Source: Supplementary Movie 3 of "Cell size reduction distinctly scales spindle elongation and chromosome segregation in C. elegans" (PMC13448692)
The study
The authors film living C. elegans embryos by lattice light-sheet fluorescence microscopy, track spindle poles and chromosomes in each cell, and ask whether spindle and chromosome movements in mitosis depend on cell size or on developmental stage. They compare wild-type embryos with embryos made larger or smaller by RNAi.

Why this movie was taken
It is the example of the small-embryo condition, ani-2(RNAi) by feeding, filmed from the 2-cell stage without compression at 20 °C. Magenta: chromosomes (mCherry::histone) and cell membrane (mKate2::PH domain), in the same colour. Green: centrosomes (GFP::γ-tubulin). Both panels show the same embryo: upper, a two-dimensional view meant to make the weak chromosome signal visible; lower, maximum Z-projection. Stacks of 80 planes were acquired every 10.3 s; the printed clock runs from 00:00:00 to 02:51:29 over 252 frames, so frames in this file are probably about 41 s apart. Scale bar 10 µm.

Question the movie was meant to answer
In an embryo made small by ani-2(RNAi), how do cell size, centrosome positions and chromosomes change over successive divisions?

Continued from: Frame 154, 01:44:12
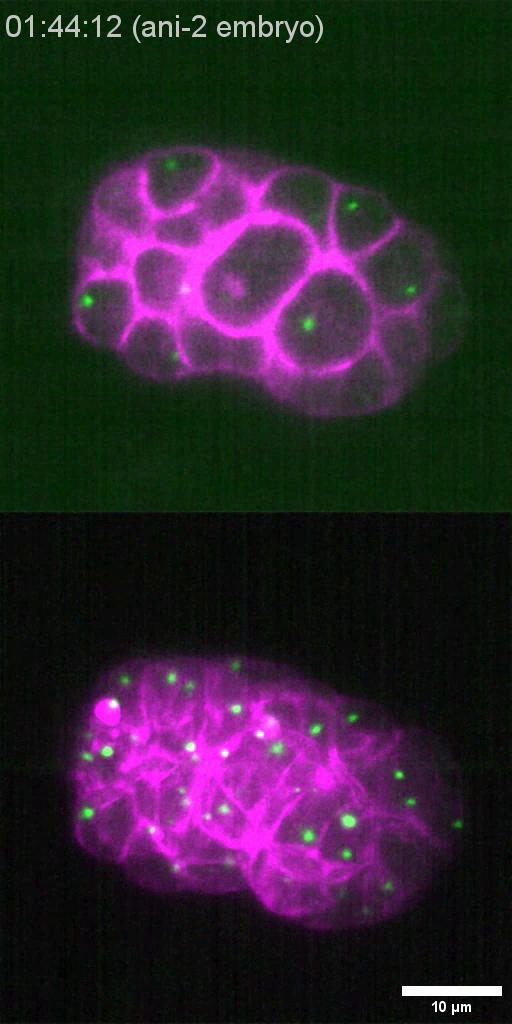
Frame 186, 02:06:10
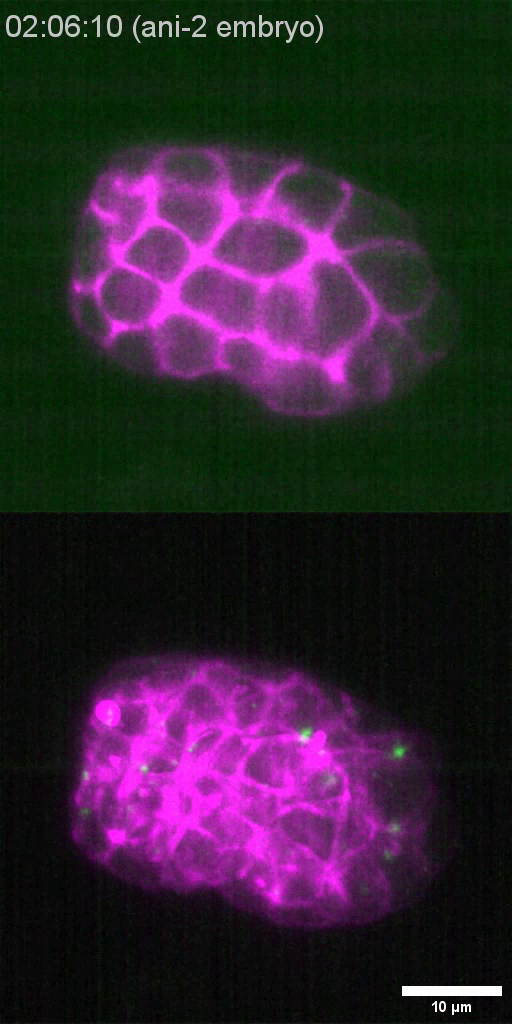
The embryo completes a staggered wave of division in its core and at its posterior end, then enters a lull in which most cells are in interphase. Ea divides first: it pinches from both sides by 01:45:34, and a smaller cell occupies its place by 01:47:38. Ep, still round and about 9–10 µm across, has central compact chromatin at 01:46:56; its nearly superimposed poles then lie about 6 µm apart by 01:48:19, and its profile is indented and shrinking by 01:51:04. This fits cleavage on a tilted spindle, giving four gut precursors.

Other inner cells, probably MS descendants, peak next, with bright centrosome pairs and compact chromatin at 01:51:45. A rounded ventral cell beside Ep's former position, perhaps D, then divides: its poles widen from about 3.5 to nearly 7 µm between 01:53:49 and 01:57:55, when a closing ring appears between them.

γ-tubulin foci then dim, nearly vanishing by 02:02:44, consistent with pericentriolar disassembly and lengthening cycles. AB-type surface cells now surround a packed core. A few posterior foci remain or brighten; two in a rounded cell widen from about 5 to 7.5 µm, probably a late spindle in a C or D-lineage cell, so asynchrony persists.

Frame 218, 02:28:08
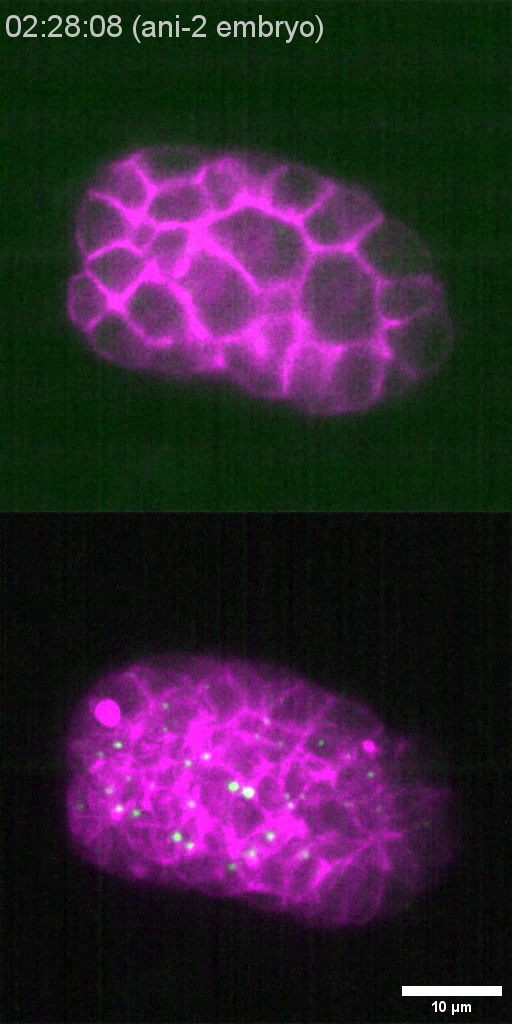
The lull ends with another AB-type round, probably AB32 to AB64. γ-Tubulin foci reappear across the surface by 02:09:36, are widespread and bright by 02:13:43–02:17:09, then shrink. Brightening begins about 36 minutes after it did in the last round, against just over 30 before, so cycles still lengthen. Synchrony also looks looser: at 02:17:09 an anterior cell holds clumped chromosomes while others already have strong, separated poles. Smaller dorsal profiles by 02:20:35 suggest many divisions are complete.

An inner anterior cell, perhaps a pharyngeal precursor, lags. It is round at 02:20:35 with poles about 4.6 µm apart, then dumbbell-shaped at 02:24:42 with chromatin masses about 5 µm apart. Its furrow indents from both sides, unlike the one-sided furrows of surface cells, perhaps because neighbours surround it.

The gut precursors remain the largest cells in the core. Two bright foci beside them, 1.5 µm apart in projection, may mean one is nearing mitosis, but could belong to different cells.

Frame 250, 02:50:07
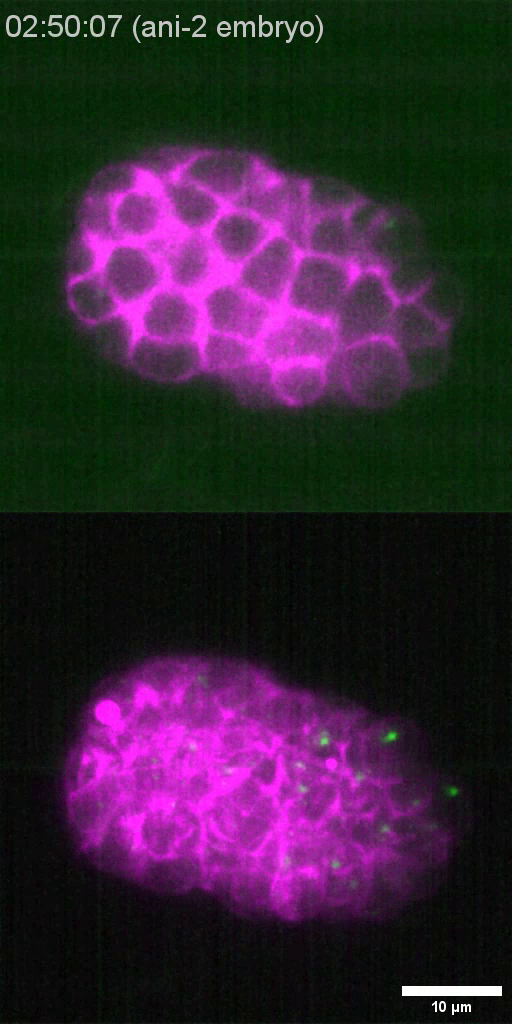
The gut lineage divides again, probably moving from four cells towards eight. The dorsal gut precursor rounds up and matures its centrosomes, with poles 4.4 µm apart at 02:35:42. By 02:39:08 they are about 8 µm apart, chromatin masses are separated by about 5 µm, and a two-sided furrow pinches the cell, as in the earlier inner-cell division. Membrane separates its daughters by 02:42:34. Its mother lineage cell E reached 12 µm, consistent with shorter spindles in smaller cells. This anaphase comes just over 50 minutes after Ea's, so the gut cycle remains slower than AB's. The large posterior core cell, probably another gut precursor, follows: chromosomes gather beside a bright γ-tubulin focus by 02:46:00, the cell elongates and is pinched from both sides by 02:48:44, and two daughters lie apart by 02:50:07, about an hour after Ep's division.

A ventral cell, lineage unclear, rounds up with condensed chromatin and is replaced by two stacked cells; the outer one bulges out, then flattens.

Anterior γ-tubulin foci fade, suggesting another AB interphase, while several posterior foci brighten, so some posterior cells are entering or passing through mitosis. The two brightest drift between about 10 and 8 µm apart without steady elongation, so they probably belong to different cells.

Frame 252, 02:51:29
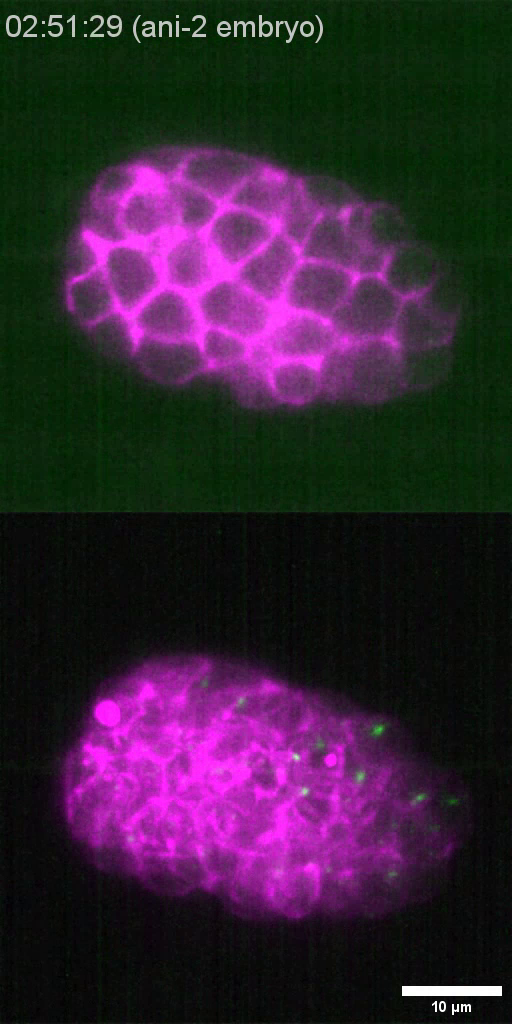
The embryo ends the movie with most cells in interphase and only a scattered few in mitosis. In the core, a γ-tubulin pair beside the smaller round body, probably the internalised polar body, brightens and widens from about 2.4 to 3.5 µm. This suggests that one cell is maturing and separating its centrosomes, perhaps before metaphase. A nearby focus fades instead, consistent with mitotic exit, so neighbours are out of phase.

The two posterior foci now lie about 10.3 µm apart, but this gap only undoes the shortening of the preceding minutes, a walled cell lies between them in section, and the rearmost has another faint focus within 3.5 µm. They are therefore probably centrosomes of neighbouring cells rather than the poles of one lengthening spindle. The rearmost dims, as if its cell were leaving mitosis.

Interphase profiles now measure roughly 5–6 µm, while the embryo remains about 40 µm long: nearly three hours of cleavage have partitioned its volume without growth.

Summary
An *ani-2(RNAi)* embryo about 40 µm long divided its volume into progressively smaller cells without growing. In each cycle, centrosomes separated and gained γ-tubulin, their poles moved apart at anaphase, actomyosin furrows divided the cell, and γ-tubulin was then lost. AB divided before P1 (around 00:08), then the AB daughters together, EMS and P2 in turn (00:21–00:34). AB descendants kept dividing in near-synchronous rounds, followed by MS, E and C at 00:49–00:58, P3 at 01:13 and probably C's daughters at 01:28–01:32. The AB interval lengthened from about 16 minutes to 20, 24, just over 30 and finally about 36, the last two judged from centrosome brightening.

Ea and Ep left the surface between 01:25 and 01:44 as gastrulation began, and divided only once inside. After a lull near 02:02, another AB-type round peaked around 02:13–02:17, and two probable gut precursors divided at 02:39 and 02:48. By 02:51 most cells were in interphase. Unequal inheritance of regulators probably sets this timing, cortical dynein probably moves the poles, and contacts probably shape the furrows.

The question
The movie answers this partly. Cell size falls clearly: two large cells (00:00:00) become many profiles 5–6 µm across (02:51:29). Centrosomes repeatedly separate, hold a fairly steady spacing, then spread within minutes at anaphase. Late spacing generally shrinks: nearly 16 µm in EMS (00:28:40), 12 µm in MS (00:51:19), and about 8 µm in a gut precursor (02:39:08). Spacing before metaphase changes less: about 4.5–5.5 µm in the AB daughters and 5–6.5 µm in their own daughters. Chromosomes condense, align and separate, but only some plates and anaphases are visible, as at 01:05:03–01:07:07. Tilt shortens projected distances. One embryo, whose size and stage change together, cannot separate their effects; that needs matched wild-type and large embryos.

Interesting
1. Surface cells often furrow from one side, whereas several inner cells (01:45:34, 02:24:42, 02:39:08, 02:48:44) furrow from both; EMS, at the surface, also indented from two sides. Free surfaces may favour ingression while contacts restrain it: in wild-type AB, one-sided closure needs contact with P1 (PMC10709429). Confidence is moderate, because single planes can mislead. Imaging myosin in 3D, then isolating cells or weakening E-cadherin adhesion, would test this.

2. One polar body stays at the anterior end, while the other moves in with AB's furrow (00:06:00–00:06:41). A round body then lies within ABp's outline and its descendants, shrinking from about 2.5 µm (00:23:10) to little over 1 µm by 02:31. It is probably the second polar body, which AB-lineage cells normally engulf (PMC11581207), being degraded. Confidence is fairly high for its identity and moderate for degradation. Tracking it with phagosome and lysosome markers, and in *ced-1* mutants, would test both.

3. Ea and Ep become the largest interior cells (01:44:12) yet cycle slowly; the later gut interval, just over 50 minutes to about an hour, exceeds AB's 36. Gut fate may override size in setting timing. Confidence is fairly high for the delay and low for the cause. Cell-cycle reporters in *end-1 end-3* mutants and in embryos of different sizes would test it.

